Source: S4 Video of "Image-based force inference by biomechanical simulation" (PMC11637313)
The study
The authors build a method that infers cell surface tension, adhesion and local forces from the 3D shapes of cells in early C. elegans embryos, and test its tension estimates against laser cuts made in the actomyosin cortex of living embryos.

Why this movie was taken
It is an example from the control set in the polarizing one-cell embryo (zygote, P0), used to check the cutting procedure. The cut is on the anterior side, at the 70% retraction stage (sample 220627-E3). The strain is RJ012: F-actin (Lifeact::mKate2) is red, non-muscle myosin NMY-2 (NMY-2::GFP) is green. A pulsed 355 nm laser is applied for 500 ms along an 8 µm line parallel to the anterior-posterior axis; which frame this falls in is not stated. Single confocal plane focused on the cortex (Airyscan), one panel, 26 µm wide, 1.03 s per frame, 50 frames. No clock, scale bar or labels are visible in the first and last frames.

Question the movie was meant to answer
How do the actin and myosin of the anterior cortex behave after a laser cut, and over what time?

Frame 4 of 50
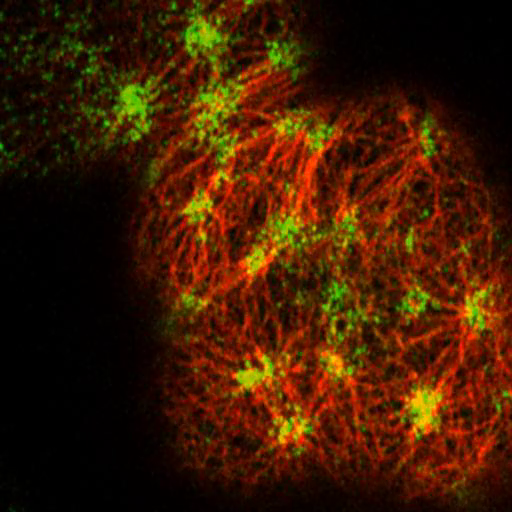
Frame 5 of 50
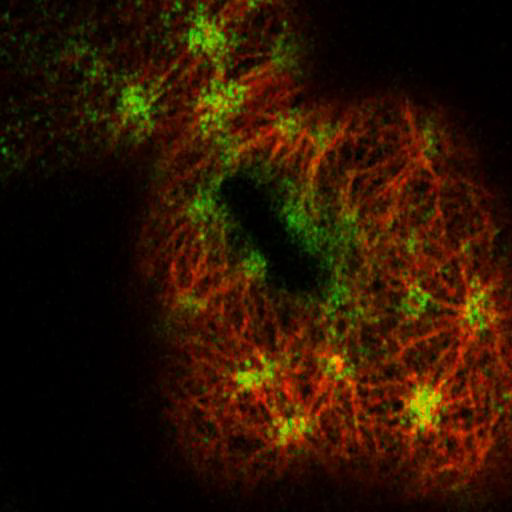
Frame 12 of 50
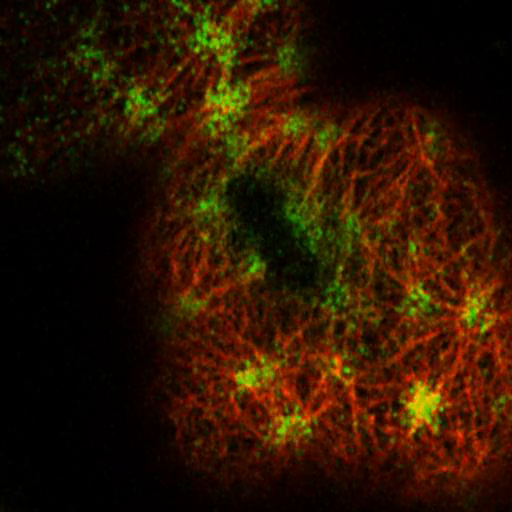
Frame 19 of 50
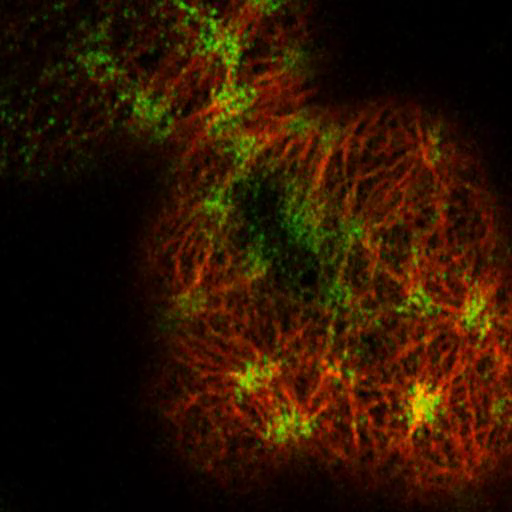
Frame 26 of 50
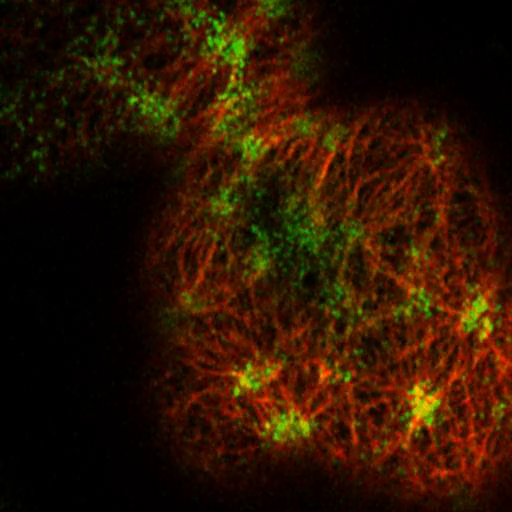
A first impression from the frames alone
The recovering myosin patch may re-form where the ablated NMY-2 focus was, as if the membrane kept a positional memory. Seen: before the cut, the middle of the future cut line holds a large elongated NMY-2 focus, while the stretch nearer the neck is mostly actin bundles and open mesh with little myosin. After ablation the gap does not refill evenly. NMY-2 gathers in the middle (frames 20-30) and stays there to frame 50, while the neck-side pocket stays myosin-poor and regains faint Lifeact threads instead. Inference: the recovered pattern roughly repeats the pre-cut one, as it would if active RhoA or anillin on the surviving membrane templated recruitment. Alternatives are spread of myosin from the cut focus's remnant on the flank, uneven laser damage, or coincidence in a single wound. The notes describe the uneven infill but do not compare it with the pre-cut map.

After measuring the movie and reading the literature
Cut myosin cluster refills from the wound edges
In one laser-cut worm egg, myosin returned most strongly near where a cut cluster had been, but both halves of that cluster survived beside the cut and the gap filled from its edges with its centre last, so the movie gives no good evidence that the bare membrane remembered the spot.

The decisive tests, many cuts on and off foci and a RhoA or anillin marker, cannot be run on these movies. What follows concerns one cut through one large focus.

A C. elegans zygote concentrates NMY-2 into foci on its anterior cortex. Here the laser line, burned between frames 4 and 5, crossed one of them. The first reader saw myosin return mostly to the middle of the wound, where that focus had been, and proposed that the membrane remembers the site.

Part of this is in the pixels. Before the cut the middle held about four times the myosin of the stretch nearest the neck, and from frame 20 the middle and deep part is again brighter. At frames 20 and 30 the three brightest of six bins are the old three. But the likeness is coarse. The middle returns to 0.59 of its old level and the neck pocket to 1.49 of its own. Inside the wound, before and after agree weakly (r 0.34-0.54, against 0.77-0.93 in uncut cortex). The best line correlations, about 0.8, are equalled by 6-8% of unrelated lines.

The order of filling also argues against a template. Infill along the cut is nearly flat at frames 9-16, and across the middle rows the gap fills from its edges, with half-recovery at frames 15-17 near the rims and 26 at the centre. Both halves of the cut focus survive about 1.5 um to either side. I think refilling from these edges, with local recruitment, is the most likely account.

Several measurements weaken it. The halves do not simply slide together: the left moves little before frame 25 and the right drifts outward until frame 20. An untouched focus on the left moves inward too, and neck rows without a large focus also fill edge-first. Optical-flow transport explains about half the signal and does not beat the static pre-cut map.

The posterior zygote cut, S5, makes a different point. Its brightest late site was ordinary before the cut, yet climbed from about 11 to 75 inside the wound, apparently in place. A wound can therefore gather a cluster with neither an old focus nor obvious remnants. That is one movie, and its gain is modest against uncut cortex. The three blastomere cuts had no large focus to remember.

The paper measures recoil and requires that the cortex repairs; an earlier paper with this strain requires rapid healing. RhoA pulses without myosin are known, so a template is conceivable but untested.

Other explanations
1. Membrane template (active RhoA/anillin left behind): about 0.08. For: top-three bins match at f20 and f30; r about 0.8 there, matched by only 6-8% of other lines. Against: infill flat at f9-f16, centre fills last, weak 2D match. No marker imaged.

2. Wound response or fresh pulsed focus, independent of the old one: about 0.25 as main cause here. For: S5, 1 of 1 zygote cut off a large focus. Its brightest late site was ordinary before (35 vs box median 32, 65th percentile), fell to about 11 and rose to 75 by f29. Its excess appears inside the wound by f20-22 (39/34/50/45 across the central 40 px) while signal beyond 40 px is little changed, so it looks in-situ. It also shows that edge remnants are not needed for a central cluster. Against: S5 gain is modest against uncut posterior cortex (2.11x vs maximum 1.84x at 10-px smoothing, but 2.73 vs 2.75 at 6 px); in S4 the filling is edge-first.

3. Uneven laser damage: about 0.03. All six bins are uniformly dark at f5 (2.4-5.2); unequal membrane damage would be invisible.

4. Focus, bleaching or display artefact: about 0.04. Uncut foci keep their pattern (median same-line r 0.82 at f30). Bleach recovery contributes to the even infill.

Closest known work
Nearest opened: PMC8484649 (passages). Same strain RJ012 and the same type of 355 nm cut, in E and MS cells; only cells with "rapid healing of the cut" were kept. Differs: zygote here, and the passages read do not compare the refilled pattern with the pre-cut focus. What is left as new is only a description of edge-first, uneven NMY-2 refilling after one cut through one focus.

PMC11637313 (source, opened): same data; recoil measured, repair required, no infill map.

PMC5354522 (opened, passages): zygote NMY-2 foci coincide with active RhoA; a ~30 s, ~5 um RhoA pacemaker persists under nmy-2 RNAi. This makes a template conceivable; ablation appears in the passages read only as a source of material parameters.

Search hits not opened: PMC6636100 (HeLa single-cell wound), PMC12341579 (epithelial wound myosin clusters). Nine searches found no report of positional memory of a cut NMY-2 focus; classic papers outside the index may exist. Two ids tried from memory were unrelated.

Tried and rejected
Along-cut correlation as proof of memory: 6-25% of unrelated lines do as well at f20-f50, and a 90-px line holds few independent patches. Flank profile at f5 as sole predictor: r 0.66-0.89 at f20-f40, but flanks correlate 0.86 with the pre-cut line, so the two cannot be separated. Optical-flow advection: inconclusive. "The two halves slide together": rejected as stated, since tracking shows little remnant movement before f20-25. S5 strip in a check missed part of the cluster; replaced by maps and a cross-profile. S5 red is saturated in 18% of pixels; only its posterior part was used.

